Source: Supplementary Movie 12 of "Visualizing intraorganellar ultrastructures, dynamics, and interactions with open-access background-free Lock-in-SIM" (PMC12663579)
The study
The authors develop Lock-in-SIM, a reconstruction method for two-dimensional structured illumination microscopy that separates the modulated in-focus signal from unmodulated background, and use it to film fine structures inside organelles of living cells.

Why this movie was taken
It is one of the live-cell tests of the method on mitochondria. The signal (white on black) is a fluorescent dye that labels the inner mitochondrial membrane, including its inward folds, the cristae. The caption does not name the dye; the related figure uses PKmito DEEP RED. The methods describe this labelling in U2OS human osteosarcoma cells; no drug or genetic treatment is mentioned. There is a single panel, apparently a single optical plane reconstructed with Lock-in-SIM. The clock printed at top left runs from 0.00 to 69.76 s over 65 frames, about 1.1 s apart if evenly spaced. Scale bar 1 µm.

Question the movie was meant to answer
How do the shape, position and internal membrane organisation of mitochondria in a living cell behave over about a minute?

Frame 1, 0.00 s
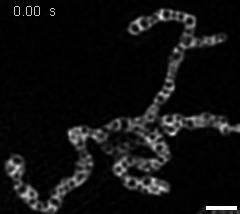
The system is a small stretch of the mitochondrial network, apparently in a U2OS cell. Each mitochondrion is a tubule with two membranes: the inner one lines the wall and folds inward as cristae, which hold the respiratory chain and ATP synthase, while the space it encloses, the matrix, holds metabolic enzymes and mtDNA nucleoids. The dye marks only the inner membrane, so dark interior means matrix with little membrane. In other work, motors on microtubules, ER contacts, and fusion and fission machinery reshape these tubules within seconds to minutes, and cristae remodel on a similar timescale. The movie asks how much of this happens in about a minute without any reported perturbation.

At the start the mitochondria are long, bent and in places branched, roughly 0.3–0.5 µm wide, rather than fragmented into separate spheres. Bright membrane bridges divide them into a chain of round, membrane-poor matrix pockets, with denser folds between. Some pockets probably house nucleoids, which are known to sit in gaps between cristae, but DNA is unlabelled here. Several tubules converge in the central tangle, where a single plane cannot separate true junctions from crossings; the fainter stretch inside the loop probably lies slightly out of focus. One frame cannot show whether any narrow neck is a fission site.

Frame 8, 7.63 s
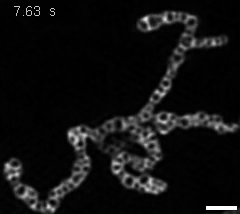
Parts of the network are being pulled while other points hold still, so the tubules deform rather than drift together. The right limb of the central loop, the base of the long arm and the neighbouring tubule all shift about 0.15–0.3 µm toward the loop's interior, largely gradually, while the upper branch point and the lower left arm move much less. Uneven motion like this rules out simple stage drift. It probably reflects motor or cytoskeletal forces acting against local tethers, though neither is labelled.

The upper hooked arm's free end holds its place at first, then retracts about 0.3 µm toward its bend, mostly in the last 2–3 s. The arm shortens, and the pocket behind its tip becomes broader, which suggests its contents are being compressed or its cristae rearranged; tilting out of the plane could contribute.

Along the long arm, matrix pockets keep their order and travel with the tubule, so the main membrane partitions outlast this motion. No clear fission or fusion is seen.

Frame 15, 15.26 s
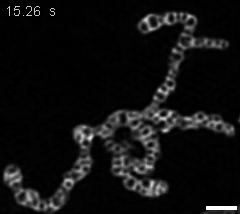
The right-hand tubule loses its link to another mitochondrial end at the edge of the field. Until about 12 s membrane signal joins the two without a dark gap. At 12 s the neighbour moves in and the tubule's end is tugged about 0.2 µm toward it; over the next 2–3 s the end springs back past its starting position, the neighbour withdraws, and the signal between them falls to background, leaving a blunt, free end. This could be fission under tension, as described where a thin tubule is pulled off a mitochondrion (PMC10998583), or the parting of two ends that were only touching; the dye marks only inner membrane and the neighbour is barely in view.

The central loop meanwhile refolds in three dimensions. Between about 11 and 13 s the hazy stretch along its lower side resolves into a tubule with distinct pockets and cristae, so it probably moved into the plane rather than built new cristae. A dark gap also opens between the inner limb and the upper arc; two overlapping tubules sliding apart would look the same as fission.

Tension changes direction elsewhere: the left corner and the base of the long arm shift about 0.15–0.2 µm to the same side, reversing the base's earlier motion. The long arm bends with its pockets in order. In the hooked arm, the pocket behind the tip looks clearer and rounder.

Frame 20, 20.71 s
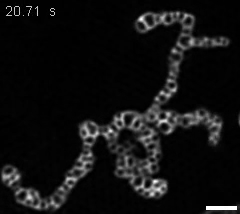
The right-hand tubule folds sharply near its end. Its blunt tip swings about 0.7 µm between 16.4 and 18.5 s, then draws back slightly, while the tubule's base stays comparatively still. This burst, about 0.3 µm/s, comes 3–4 s after the end lost its link to the neighbouring mitochondrion, so release from that attachment probably allowed it; the delay suggests that a motor or a bending cytoskeletal track supplied the pull, rather than elastic recoil alone. The tubule bends without breaking.

The central loop and its left corner continue toward the right-hand tubule by about 0.1–0.2 µm, while the hooked arm and the long arm's far end shift slightly the other way. Under this uneven load, the upper arc's main matrix pocket widens and a pocket beside the right-hand junction becomes rounder, suggesting cristae are spreading apart, although tilting could also expose these spaces.

The lower tubule closes its gap with the loop; the dye cannot distinguish contact from overlap or fusion. The inner limb's upper end now abuts the arc's left side, weakening the earlier reading of fission there.

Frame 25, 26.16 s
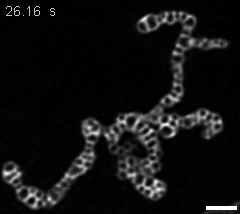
The right-hand tubule tightens its fold into a hook. Its end swings another 0.25 µm or so back beneath the bend, mostly between 21.8 and 22.9 s, then nearly stops. This second brief burst favours intermittent pulling, or release of a tether, over steady drift. The lower half of the long arm instead bows gradually toward this tubule by about 0.2 µm while the upper branch point stays put, so the branch point is probably anchored.

Inner-membrane partitions now change on a scale of seconds. In the lower left arm, a pocket already present lengthens while the row of small pockets farther out loses contrast, and a dense fold at the arm's bend resolves into separate pockets. Cristae shifting aside could do this, though rotation through the focal plane could too. The loop's right limb now shows a ladder of transverse cristae running on from the upper arc, suggesting one continuous tubule. The link between the loop and its left corner becomes thin and faint: either a constriction or a stretch leaving focus, not yet fission.

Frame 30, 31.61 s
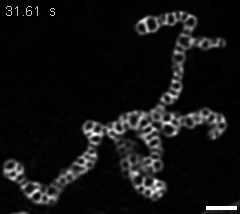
The inner membrane repartitions itself while the tubules stay whole. At the loop's left corner, one broad compartment with a bright fold inside becomes two side-by-side pockets with a clear partition between them, mostly between about 28 and 29.5 s, and the partition lasts to the end of the interval. A crista reorienting or extending across the matrix could do this in a second or two; in HeLa cells cristae merge and split on this timescale (PMC10643176). Rotation through the plane could look the same. The lower left arm's elongated pocket shortens after 30.5 s and small round pockets sharpen at its outer end, so its lengthening was short-lived, whatever its cause.

The link from the corner to the loop returns as a broader bridge with internal structure, which weakens the constriction reading. The loop's inner limb instead fades as the arc beside it stays sharp, so it is probably sinking out of focus; the bend joining the lower tubule to the loop also dims from about 28 s. The base of the long arm resolves into distinct pockets.

The right-hand hook moves outward by about 0.15 µm without unfolding, and the lower left arm shifts toward the loop by about 0.1 µm. The lower tubule's tip stays put, probably tethered. In the upper side branch, a round pocket opens as its tip dims and draws back slightly.

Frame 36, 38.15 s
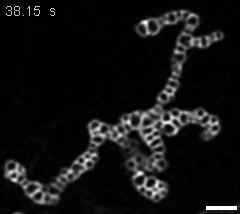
The network is drawing inward from both sides, and slack tubules are packing together without clear breaks. The right-hand hook reverses its outward drift and shifts about 0.2 µm toward the loop, while the left corner moves about 0.15–0.2 µm toward the loop from the opposite side. The right tubule's base shortens mostly between about 32.7 and 34.9 s, bringing its pockets against the large junction pocket. The corner's narrow link becomes a short, broad, structured contact, further weakening the fission reading. Opposing motor or cytoskeletal pulls, or recoil from earlier tension, could do this.

The loop's right limb shifts sideways yet keeps its ladder of cristae, roughly 0.2 µm apart, so these partitions are stable for several seconds despite bending.

The side branch swings about 0.25 µm toward the hooked arm, fastest near 34–35 s, while its root stays put. The lower half of the inner limb keeps sinking from focus. The bend that joined the lower tubule to the loop at the start fades almost to background by 37–38 s, leaving the tubule with a rounded, capped end. Because it dimmed gradually over about 10 s while the tubule stayed sharp, the bend probably sank from focus, but separation there cannot be excluded.

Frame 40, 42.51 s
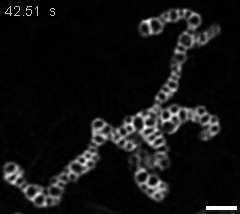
The loop tilts through the focal plane, so its parts trade places in focus. Between about 41.4 and 42.5 s, the inner limb's blurred upper portion resolves into distinct pockets ending in a rounded one, while the loop's lower side and the foot of its right limb lose their sharp cristae. Such opposite changes within a second fit tubules moving vertically better than simultaneous building and loss of membrane. The rounded end could be a free tip, but the adjoining haze suggests the limb may simply bend out of view, so fission is unproven.

The lower tubule shifts about 0.1 µm toward the loop, so its apparent tether is not fixed. The left corner also continues inward by about 0.1 µm, while the right-hand hook barely moves. The side branch swings another 0.2 µm or so toward the hooked arm, then its tip blurs, probably tilting away.

In the lower left arm, a broader pocket opens among smaller ones, consistent with cristae shifting apart or with rotation. The ladder's upper rungs persist.

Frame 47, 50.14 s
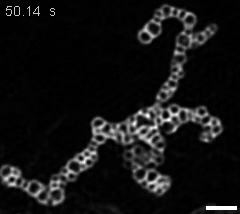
The inner membrane repartitions in the loop's upper arc. Between about 46 and 48 s the wall separating the main matrix pocket from its neighbour gives way to one wide, angular compartment, which lasts to the end of the interval. A crista detaching or swinging aside could do this, though the laddered limb sliding across the arc could also rearrange the overlap.

The inner limb's rounded end blurs by 43.6 s, then merges with dim membrane reaching toward the ladder, weakening the free-tip reading. Below it, the loop's haze resolves into faint pockets, probably as that stretch rises toward focus. The lower tubule moves another 0.1–0.2 µm to meet it; contact and overlap remain indistinguishable.

The hooked arm curls gradually, its tip swinging about 0.3 µm inward while its crest bows outward, and its two end pockets stay distinct. The lower left arm gains a larger pocket at its bend around 44 s, while its end compartment subdivides; rotation is possible. The side branch returns to focus with its pockets in a row, supporting the tilt reading.

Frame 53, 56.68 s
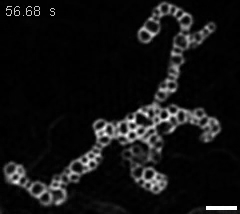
The network draws together again, and the compressed stretch between the left corner and the upper arc repartitions. The left corner and lower left arm move about 0.1–0.15 µm toward the loop, while the long arm, laddered limb and right-hand hook shift up to about 0.1 µm the opposite way, so opposing pulls or elastic recoil fit better than drift. In that stretch, irregular wavy membranes become transverse partitions by 53–54 s, then small round matrix pockets by 55–56 s. Cristae realigning under compression could do this, though sliding overlapped tubules could too.

The arc's angular compartment persists, so its altered partitioning has now lasted about 9 s. In the lower left arm, the broad pocket loses its outline as the arm bows at 52.3 s, then returns among the same neighbours a second later. Tilting probably explains this, and perhaps some earlier pocket changes in this arm.

The hooked arm narrows slightly as its right limb moves inward and its tip holds still. No clear fission or fusion is seen.

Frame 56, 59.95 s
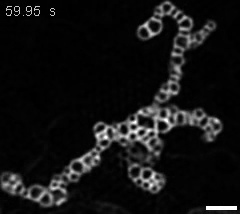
The lower left arm is being pulled at its far end, and the inner membrane there repartitions as it moves. The end swings about 0.3–0.4 µm away from the loop at a fairly steady 0.1 µm/s, pivoting on the arm's bend, which moves less. Its large end pocket survives the swing until 58.9 s, then gives way to several small pockets within about a second. Cristae could be shifting into it, but rotation through the focal plane is at least as likely. Nearer the loop, neighbouring small pockets blur into a broader one while the large pocket beside them persists.

In the upper arc, the right-hand junction's pocket becomes round and sharply walled by 58.9 s, probably by rising into focus. The angular compartment beside it has now lasted about 12 s.

The laddered limb's foot and the loop's lower side fade while the lower tubule stays sharp and shifts about 0.1 µm. The two therefore lie at different depths here; a continuous tubule sloping out of the plane and two overlapping tubules would look alike. The hooked arm's end pair turns slightly, its two pockets intact.

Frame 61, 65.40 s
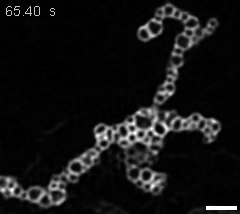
The right-hand tubule packs back into the central tangle, with its base moving more than its tip. Its basal pocket shifts about 0.2 µm inward and toward the lower tubule, and the round junction pocket follows by about 0.12 µm, mostly between 62 and 64.3 s, turning oval but staying sharply walled. This probably reflects a pull or recoil on the base. The pocket above the junction blurs away meanwhile, more likely tilting out of focus than dissolving. The arc's angular compartment becomes narrower and rounder but stays undivided, now for about 17 s, so this altered state is fairly durable.

Further up, the hooked arm reopens as its right limb bows outward about 0.2 µm, fastest at the end, bringing it against the side branch while its two end pockets hold. The lower half of the long arm bows the opposite way with its pockets in order.

The lower left arm's end keeps moving outward, partly leaving view, while a hazy pocket at its bend becomes clear. The lower tubule's blunt end loses its closed pockets, through tilting or crista rearrangement.

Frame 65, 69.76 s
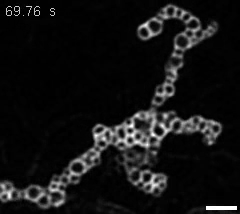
The upper arc's angular compartment loses its sharp floor after about 19 s undivided. Haze already faint in its lower half thickens from 67.6 s, leaving a smaller dark space, while the strand beside the junction pocket brightens. Membrane may be re-entering the matrix, but this part of the compartment tilting out of focus is likelier, because no discrete new partition forms. The junction pocket itself stays sharply walled.

The lower tubule's blunt end regains closed pockets by 67.6 s and shows a different arrangement by the end, so their earlier loss was reversible, whether from tilting or crista movement.

The hooked arm's right limb stays pressed against the side branch, whose blurred root has cleared into a round pocket touching the limb's base. The contact has lasted about 4 s, but nothing shows their membranes joining. Pulling continues: the lower left arm's far end moves another 0.15 µm or so, the long arm's lower half shifts about 0.1 µm, and the hooked arm's end pair holds.

Over 70 s, the tubules bend, swing and repartition internally within seconds, yet many pocket chains endure. The right-hand tubule's lost link at 12–14 s remains the best candidate for fission; no unambiguous fission or fusion is seen.

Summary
Each mitochondrion is a tubule whose inner membrane lines the wall and folds into cristae, the site of respiration and ATP synthesis, leaving membrane-poor matrix pockets between folds. Over 70 s the tubules stayed elongated while unlabelled forces, probably motors and the cytoskeleton, moved them unevenly around slower points. The right-hand tubule parted from a neighbouring mitochondrial end at 12–14 s, then folded into a hook in bursts (16–23 s). The left corner travelled roughly 0.8 µm inward by 57 s, and the central loop, open at 20.7 s, became a compact cluster. The hooked arm curled by about 50–57 s, then reopened until it touched the side branch at 65 s, and the lower left arm's end swung outward from about 57 s.

Internal partitions changed within seconds: the left corner's compartment divided at 28–29.5 s, and the upper arc's pockets opened into one at 46–48 s, losing sharpness only near the end. Other partitions persisted, notably the hooked arm's two end pockets and chains along the long arm. Focal tilting could explain some changes.

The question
The movie answers partly. Shape and position are the clearer part: frames at 0, 20.7, 38.2 and 56.7 s show local bending, swinging and packing, with motion too uneven for stage drift. Internal organisation is mixed: some pockets hold their order while their tubule moves, and others divide, open or rearrange within one to a few seconds (28–29.5 and 46–48 s).

A single plane cannot reliably separate crista remodelling from rotation, or junctions from overlap in the tangle. One separation is seen, at the field's edge, but it could be fission or the end of a contact; no unambiguous fission or fusion is seen. One small region cannot show how typical this is, and no label identifies the forces.

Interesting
First, the right-hand tubule's end was tugged about 0.2 µm toward its neighbour at 12 s, then sprang back as the signal between them fell to background. Tension can drive fission of thin mitochondrial tubules (PMC10998583), so this may be one; confidence in the separation is high, in fission low. The long arm's narrow, faint base, seen at 38.2 s and later, is a weaker candidate site. Co-image matrix, outer membrane, Drp1 and ER in a wider field.

Second, several matrix pockets look larger by the end. From wall to centre the upper branch point's pocket grew from about 0.18 to 0.22 µm and the hooked arm's end pocket from 0.16 to 0.19 µm, but the lower tubule's large pocket was unchanged from 9 s on. Sharper focus, crista rearrangement or mild swelling from light or dye stress could do this. Mean tubule width stayed below the 0.65 µm used elsewhere to call mitochondria enlarged (PMC10643176). Confidence in swelling is low. Vary light dose and dye, and measure volume in 3D with a membrane-potential reporter.

Third, pockets often lie side by side, as in the lower tubule's end, so cristae there do not simply cross the tubule as single walls. Confidence in the pattern is fairly high, its meaning low. Label mtDNA to test whether nucleoids occupy durable pockets, and use correlative electron tomography for the folds' 3D form.

